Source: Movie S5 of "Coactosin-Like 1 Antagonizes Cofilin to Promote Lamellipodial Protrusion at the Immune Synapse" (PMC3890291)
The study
The authors deplete COTL1, or replace it with normal or non-actin-binding versions, in Jurkat human T cells and test what it does to actin and cell shape during T cell activation.

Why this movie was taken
It is the empty-vector control for the spreading assay. A live Jurkat T cell stably expressing GFP-actin, transfected with the mCherry empty vector, was dropped onto glass coated with anti-CD3 antibody (OKT3), which triggers the T cell receptor. Confocal microscopy at 37°C, 63x; two planes starting at the coverglass, a new stack every 20 s for about 33 min according to the methods; the file has 80 frames and no printed clock. Four panels: top left GFP-actin (green); top right transmitted light (DIC); bottom left mCherry (red), which marks the transfected cell; bottom right merge. Scale bar 10 µm.

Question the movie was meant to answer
How do the shape, contact area and actin distribution of a control T cell change over time on an anti-CD3 surface?

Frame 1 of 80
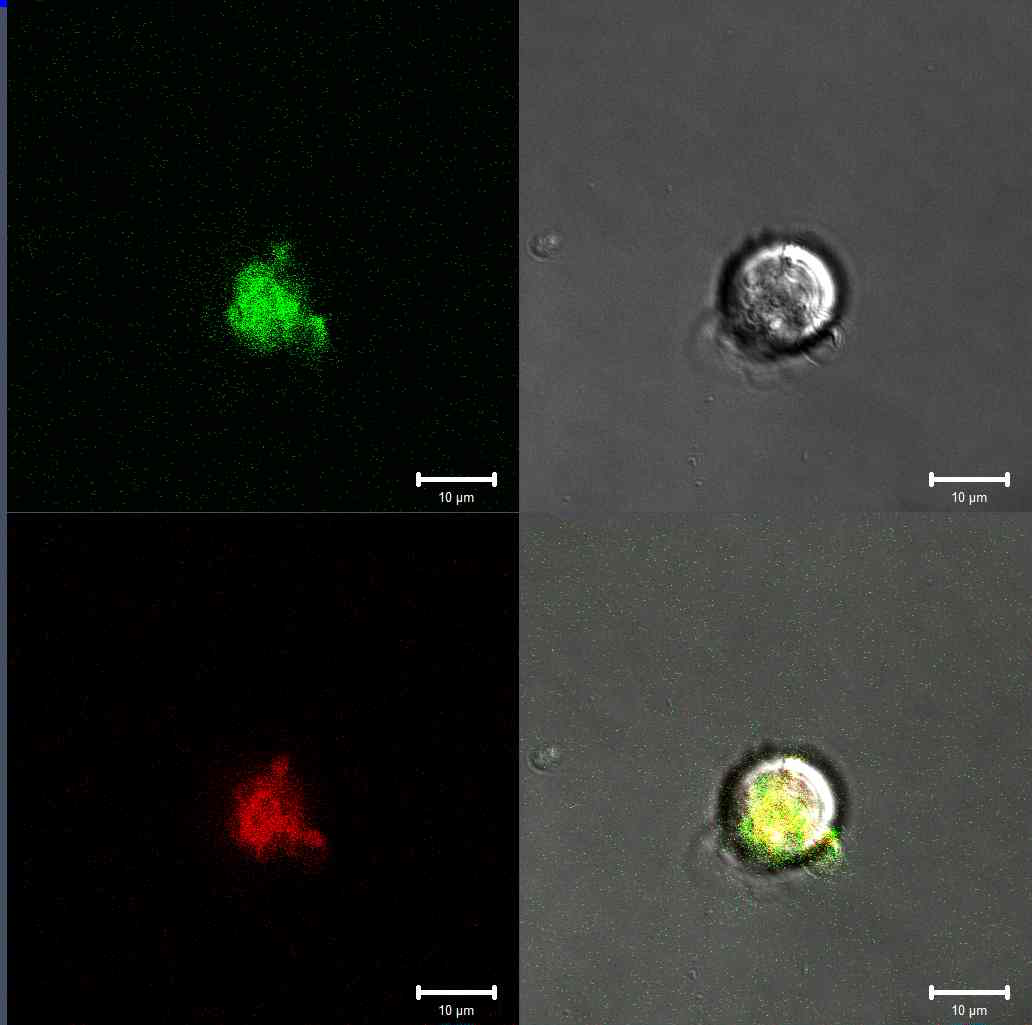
The system is a Jurkat T cell meeting a surface that imitates an antigen-presenting cell. OKT3 on the glass cross-links CD3; in T cells generally, this triggers Lck and ZAP-70 signalling through LAT, SLP-76 and Vav, which activates Rac and WAVE2 and switches on Arp2/3. Branched actin then pushes a lamellipodium outward and typically forms a peripheral ring, while retrograde flow and myosin II carry receptor clusters inward. COTL1 binds actin filaments, and this cell, which carries only empty vector and presumably keeps its own COTL1, sets the baseline for spreading.

The cell has only just begun to engage the glass. Its body is still a sphere about 15 µm across with a steep, refractile edge in DIC, whereas the fluorescent area near the coverglass is smaller, roughly 9 by 12 µm, and irregular. Two small lobes extend from this area and thin, faint membrane folds lie beside the body, so the cell is probably probing the surface with blebs or ruffles. GFP-actin fills the footprint with no peripheral ring, and mCherry, a soluble volume marker, has nearly the same outline. Most of the GFP-actin signal therefore probably reflects cytoplasm within the optical section, though slightly actin-rich lobe margins may mark early cortical assembly.

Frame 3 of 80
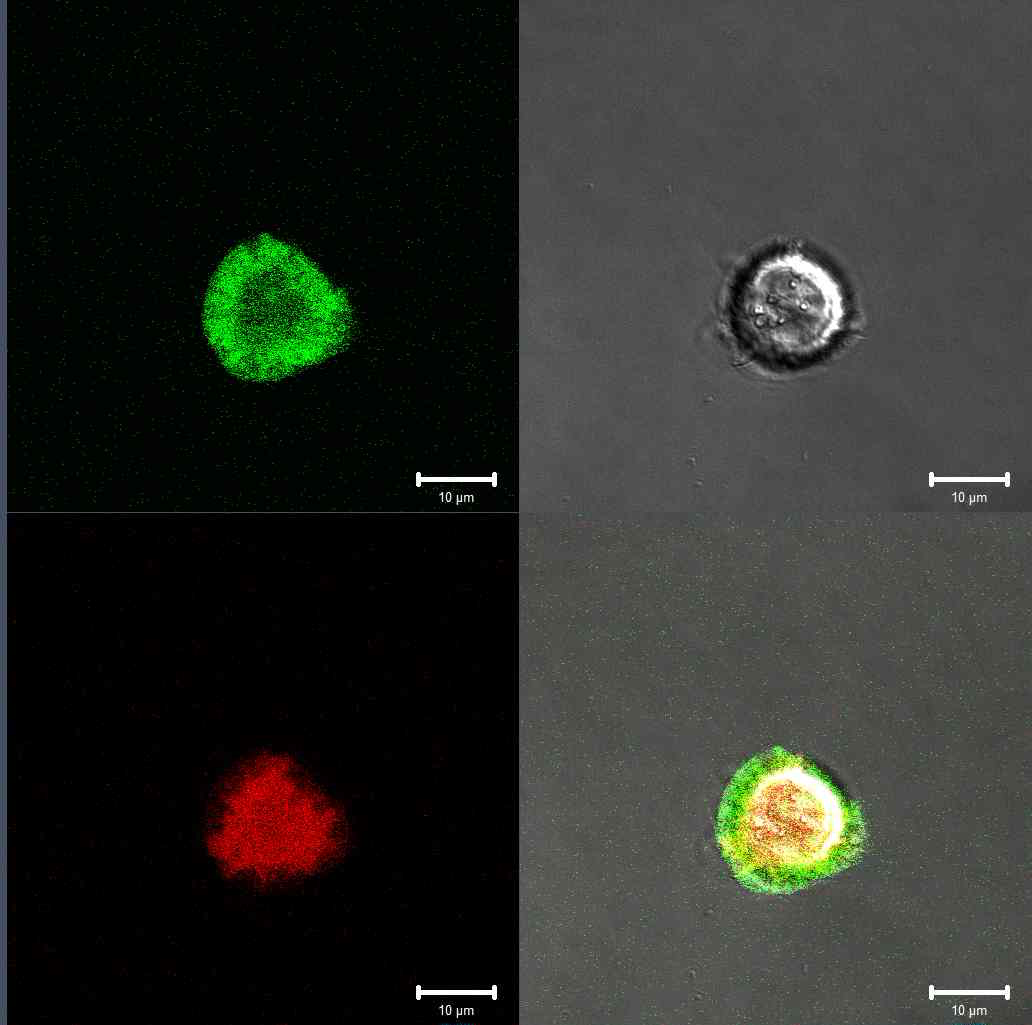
The T cell has switched from probing to active spreading, with branched actin assembly probably driving its edge outward all round. Over about 40 s the footprint widens from roughly 9 by 12 µm to 19 by 19 µm. In the second 20 s step the edge advances nearly 2 µm per side, or 0.1 µm/s, which fits lamellipodial protrusion. The early lobes are absorbed into an almost continuous margin, leaving a blunt corner where one stood. In DIC the body is still tall and rounded, so the cell is extending a thin skirt before it flattens.

GFP-actin is now sorting into a broad peripheral band, hinted at after 20 s and clear at 40 s, around a dimmer centre. mCherry fills that centre and fades at a ragged edge, so the band is actin enrichment rather than thicker cytoplasm. Central clearing probably reflects loss of cortical actin behind an edge where assembly is concentrated, although a nucleus pressed near the glass could also exclude GFP-actin while admitting mCherry. The dim centre need not be empty of filaments: in Jurkat synapses, formin-made actin arcs incorporate GFP-actin poorly (PMC5560663).

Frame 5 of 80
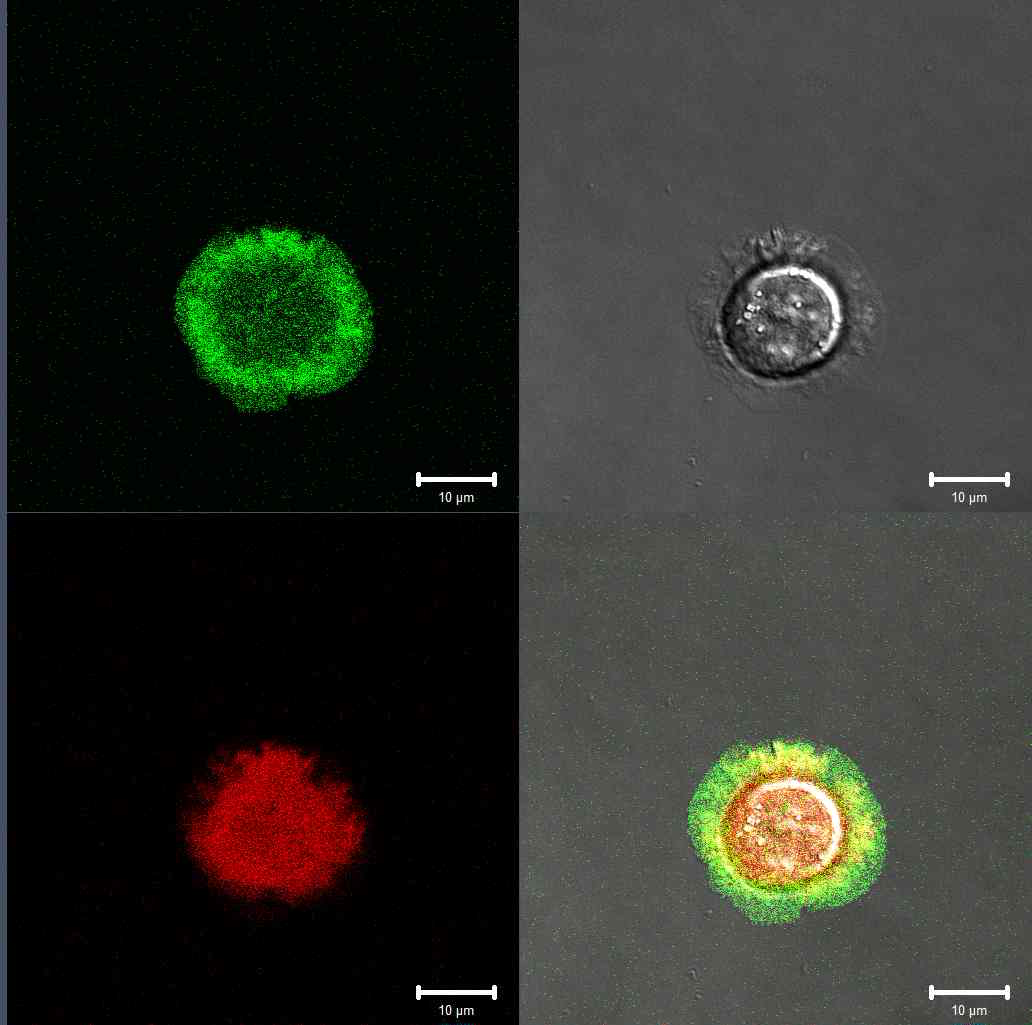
The T cell keeps spreading, but its advance is already slowing. The footprint grows from about 19 by 19 to 25 by 22–23 µm over 40 s, and its mean radius gains about 1.6 µm in the first 20 s and 1.1 µm in the second. Rising membrane tension or fewer unbound receptors at the edge could explain this. The old blunt corner is smoothed away. The upper side lags, gaining only 1–2 µm while other flanks gain 2–4 µm; DIC folds crowd its margin, so part of its protrusion is probably ruffling upward instead of adhering. The opposite side pushes out a new, notched lobe, which suggests local bursts of assembly.

The actin band moves outward with the edge, and the dim centre widens from about 9 to 15 µm. That is probably too wide for nuclear exclusion alone, favouring actin remodelling. In places GFP-actin peaks behind a dimmer outer margin, including the new lobe, where the sheet is probably thinner. The body remains about 15 µm across, so the skirt still leads flattening.

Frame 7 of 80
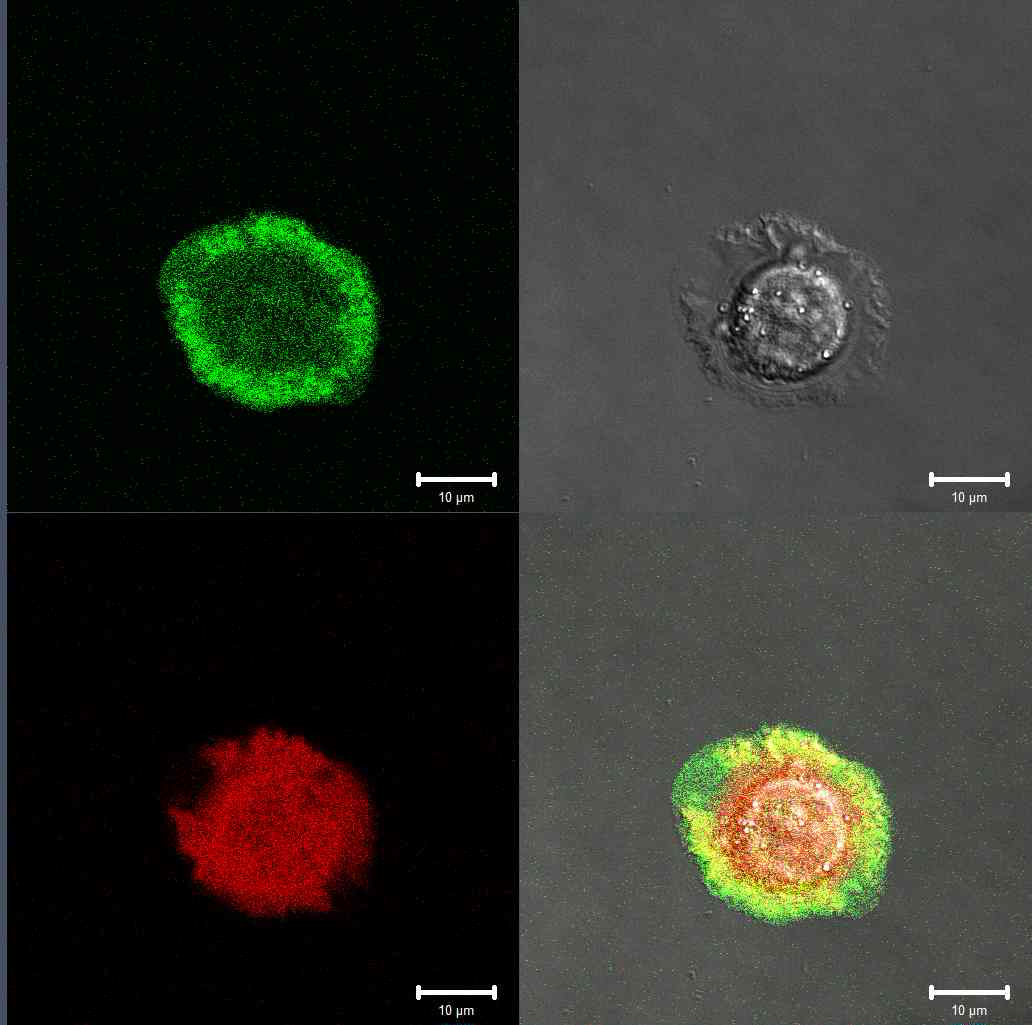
The T cell now spreads in alternating local bursts. Its footprint grows from about 25 by 23 to 28 by 25 µm over 40 s, mostly in the first 20 s. The notched lobe stops advancing while the margin beside it fills in, and a broad new lobe pushes out on another flank. The folded upper side, which lagged before, gains another 1.5–2 µm, so ruffling slows its spreading without preventing it.

The new lobe contains only moderate GFP-actin and little mCherry, as expected of a thin, actin-based sheet. Elsewhere mCherry now reaches into most of the actin band, so cytoplasm is probably filling the older skirt. The band becomes slightly narrower and patchier around a centre cleared to 17–18 µm, now wider than the body, further weakening nuclear exclusion as the sole explanation. In DIC, folds appear around much of the skirt and the body's refractile rim softens at nearly constant diameter. The body may be starting to flatten, although a focus shift could contribute.

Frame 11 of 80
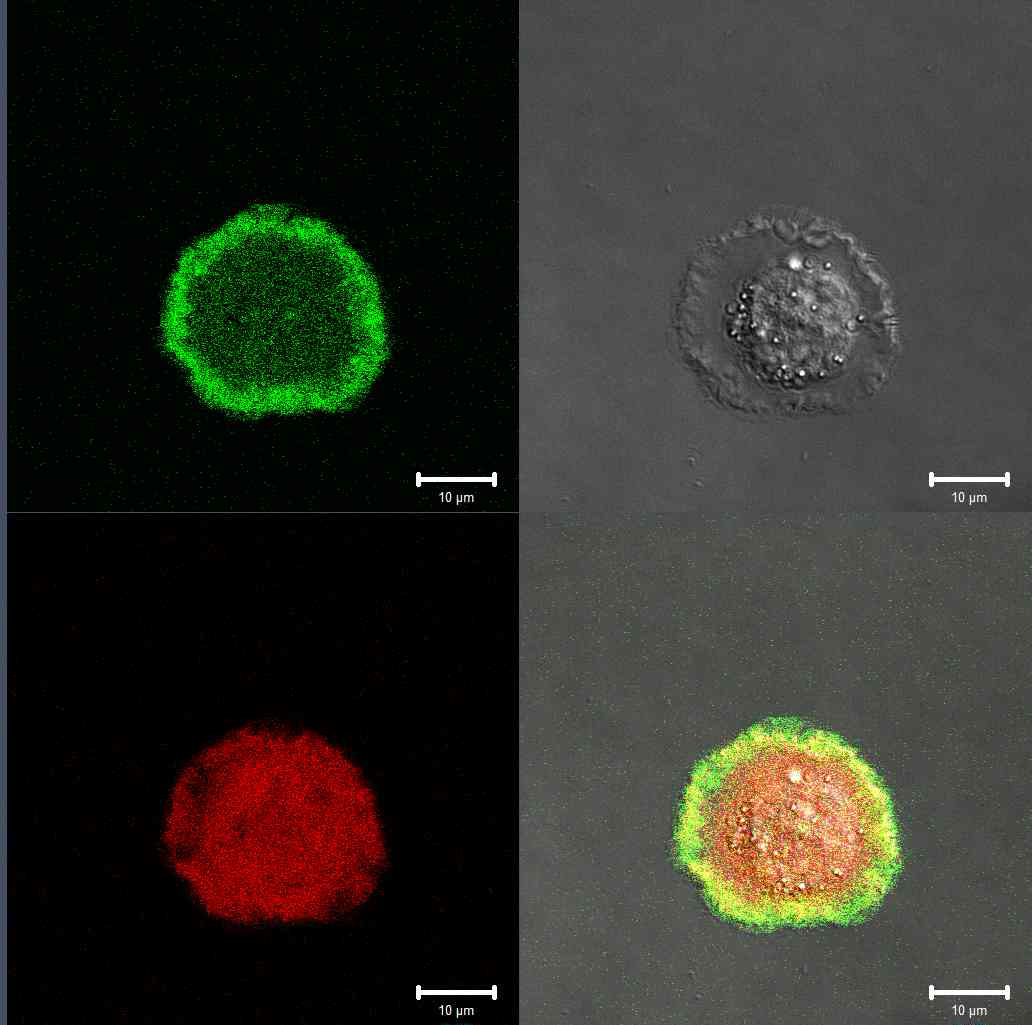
The T cell is moving from rapid expansion to consolidating its contact. Over 80 s the footprint grows only from about 28 by 25 to 29 by 27 µm, about 1 µm per side or less, and parts of the margin advance and slip back between frames. Actin assembly at the edge is probably now nearly balanced by retrograde flow and membrane tension, although single filaments are not resolved.

The lobes merge into a rounder outline, and GFP-actin forms a continuous ring about 3 µm wide around a centre cleared to roughly 20 µm. mCherry fills most of the recent lobe, so cytoplasm has followed the thin sheet, while a narrow actin-rich fringe still extends beyond it. In DIC, folds line the ring and a smoother zone separates them from the granular body. This layout resembles the lamellipodium-like outer zone and lamella-like inner zone of other T cell synapses; there the inner zone holds actomyosin arcs that GFP-actin labels poorly (PMC5560663), so its dimness here does not show that contractile actin is absent. The body's steep refractile rim fades progressively and stays lost, strengthening the case for flattening, and vesicle-like granules gather around its border.

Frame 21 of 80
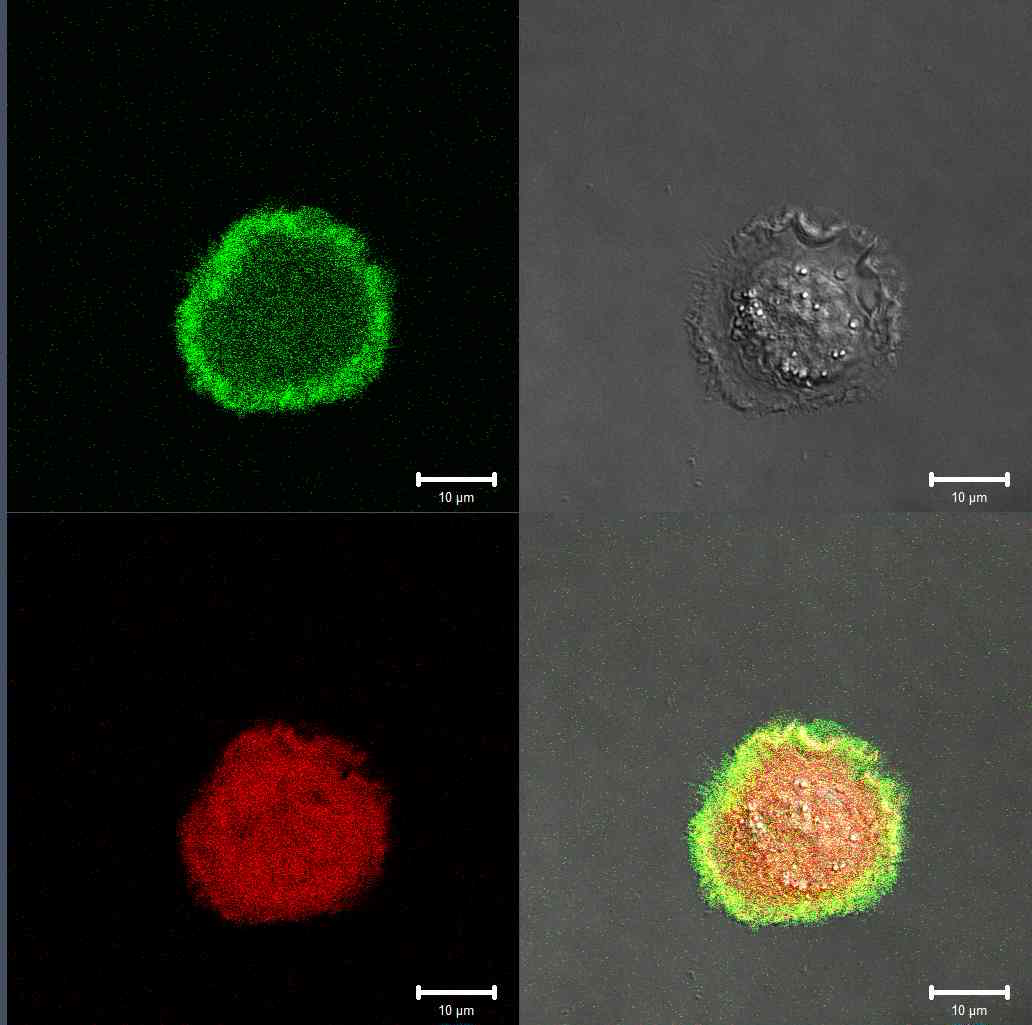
The T cell has reached a dynamic plateau: its margin keeps remodelling but gains no net contact area. Over about 200 s the footprint slips from roughly 29 by 27 to 28 by 26 µm, losing about 6% of its area, while blunt corners push out on different flanks and are withdrawn or smoothed away within a minute or so. Edge actin assembly therefore probably continues, offset by retrograde flow, membrane tension and perhaps myosin II contraction.

One flank draws back 1–2 µm and flattens, leaving a faint GFP-actin fringe and fine radial streaks in DIC, which may be retraction fibres or filopodia. On the opposite upper shoulder, deep curved folds develop, and mCherry is missing from a small slit beside them; there the sheet is probably lifting and ruffling rather than staying flat on the glass.

The actin ring stays about 3 µm wide around a centre still cleared to about 20 µm, so this pattern outlasts the spreading phase. mCherry now fills the older gaps, and the body's border blends further into the skirt, consistent with continued flattening.

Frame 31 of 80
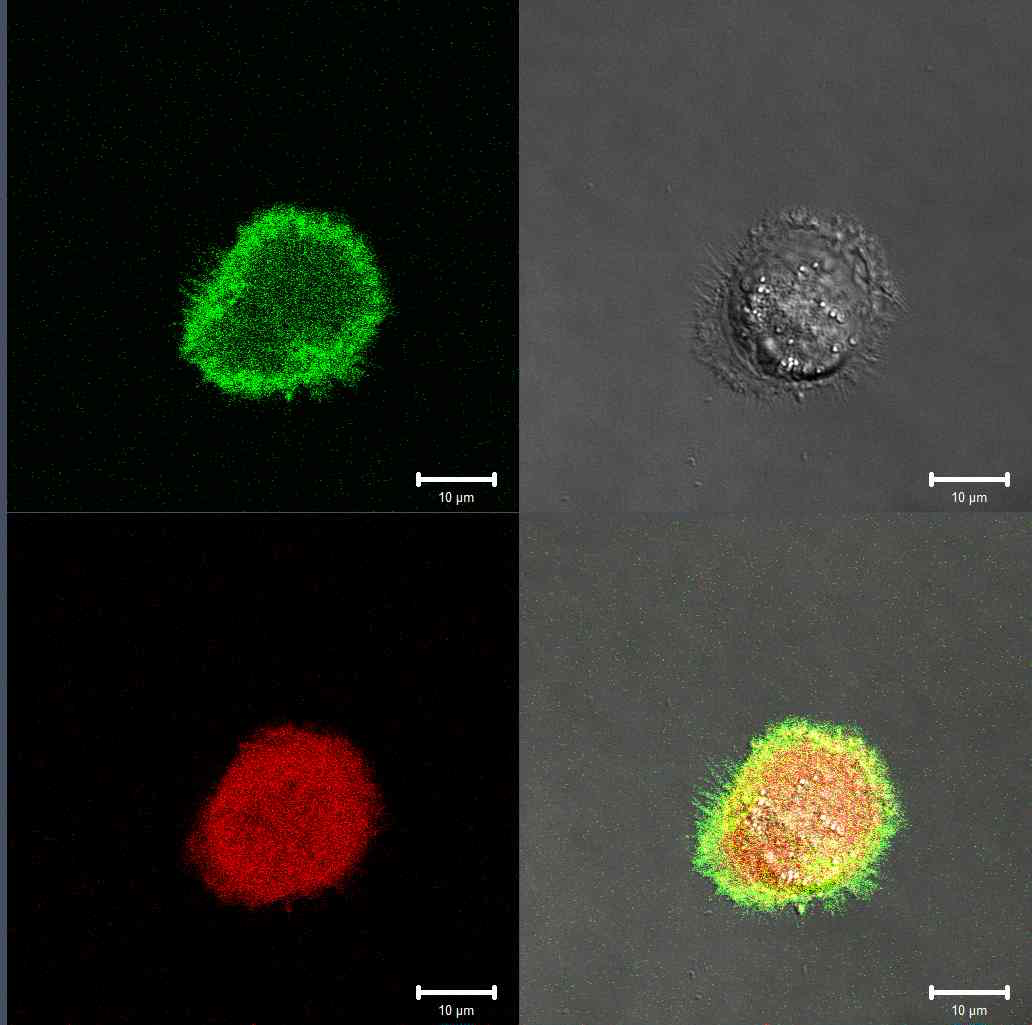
The T cell has passed from plateau into slow, uneven contraction. Over about 200 s its footprint shrinks from roughly 28 by 27 to 26–27 by 25 µm. Two opposite flanks straighten and draw in, leaving the cell elongated between them, far more slowly than it spread. Inward pull, probably from actomyosin and retrograde flow, now slightly exceeds edge assembly.

GFP-actin spikes with little mCherry multiply on these flanks, first on one and then on the other. On the first flank many tips lie near the former margin, favouring retraction fibres still anchored to OKT3, although new filopodia could contribute. Beside the second flank the actin band thickens inward, perhaps because the network compacts as the edge withdraws. The ring persists, but its cleared centre is smaller and less round.

The deep shoulder folds flatten and the mCherry slit closes, so that ruffling was temporary. In DIC the body regains a steep, shadowed rim on one side, so the flattening noted earlier is partly reversing and the body is probably rounding up.

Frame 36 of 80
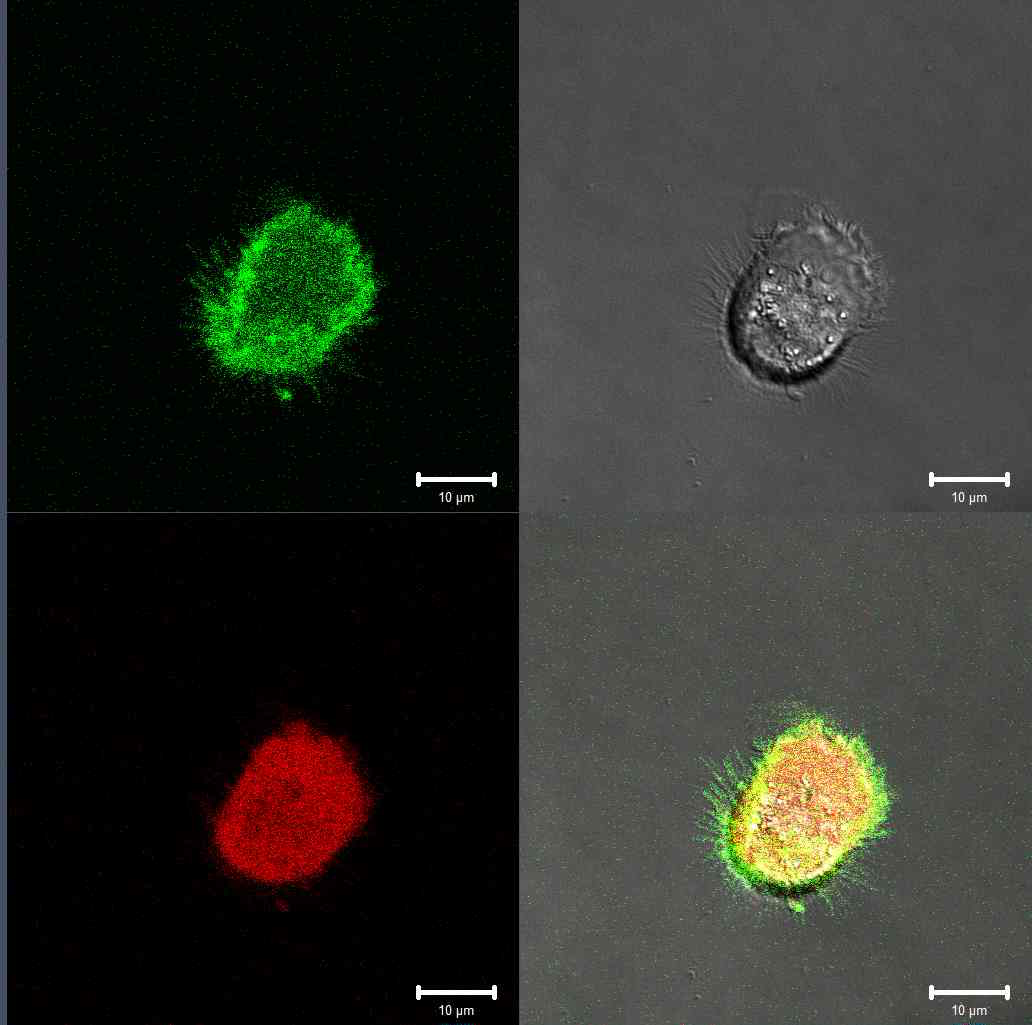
The T cell's slow contraction has accelerated into retraction and rounding. In 100 s its main footprint shrinks from about 27 by 25 to 22 by 22 µm, two to three times faster than in the previous interval but still slower than early spreading. Inward pull, probably actomyosin tension with weakening edge assembly or adhesion, now clearly dominates.

Retraction is lopsided. The whole lower margin draws in by about 3–4 µm, on both its left and right sides, while the upper and upper-right margin hardly moves and keeps its ruffled skirt. The skirt on the left collapses into GFP-actin fibres extending several micrometres, and fine radial fibres also appear along the lower right in DIC. A small knob below the cell stays fixed as the margin withdraws about 3 µm from it, strengthening the case for anchored retraction fibres; it also contains mCherry, so cytoplasm remains inside. The body's rim steepens along the withdrawing side, so rounding is now clearer.

At the upper pole, a faint veil with weak GFP-actin and mCherry emerges after about 40 s. Its fluorescence then fades, but a smooth curved outline still stands beyond the margin in DIC, so it is probably a bleb or thin sheet that has not yet withdrawn. The actin ring survives but becomes patchy around a smaller, less cleared centre, perhaps as the contracting network compacts.

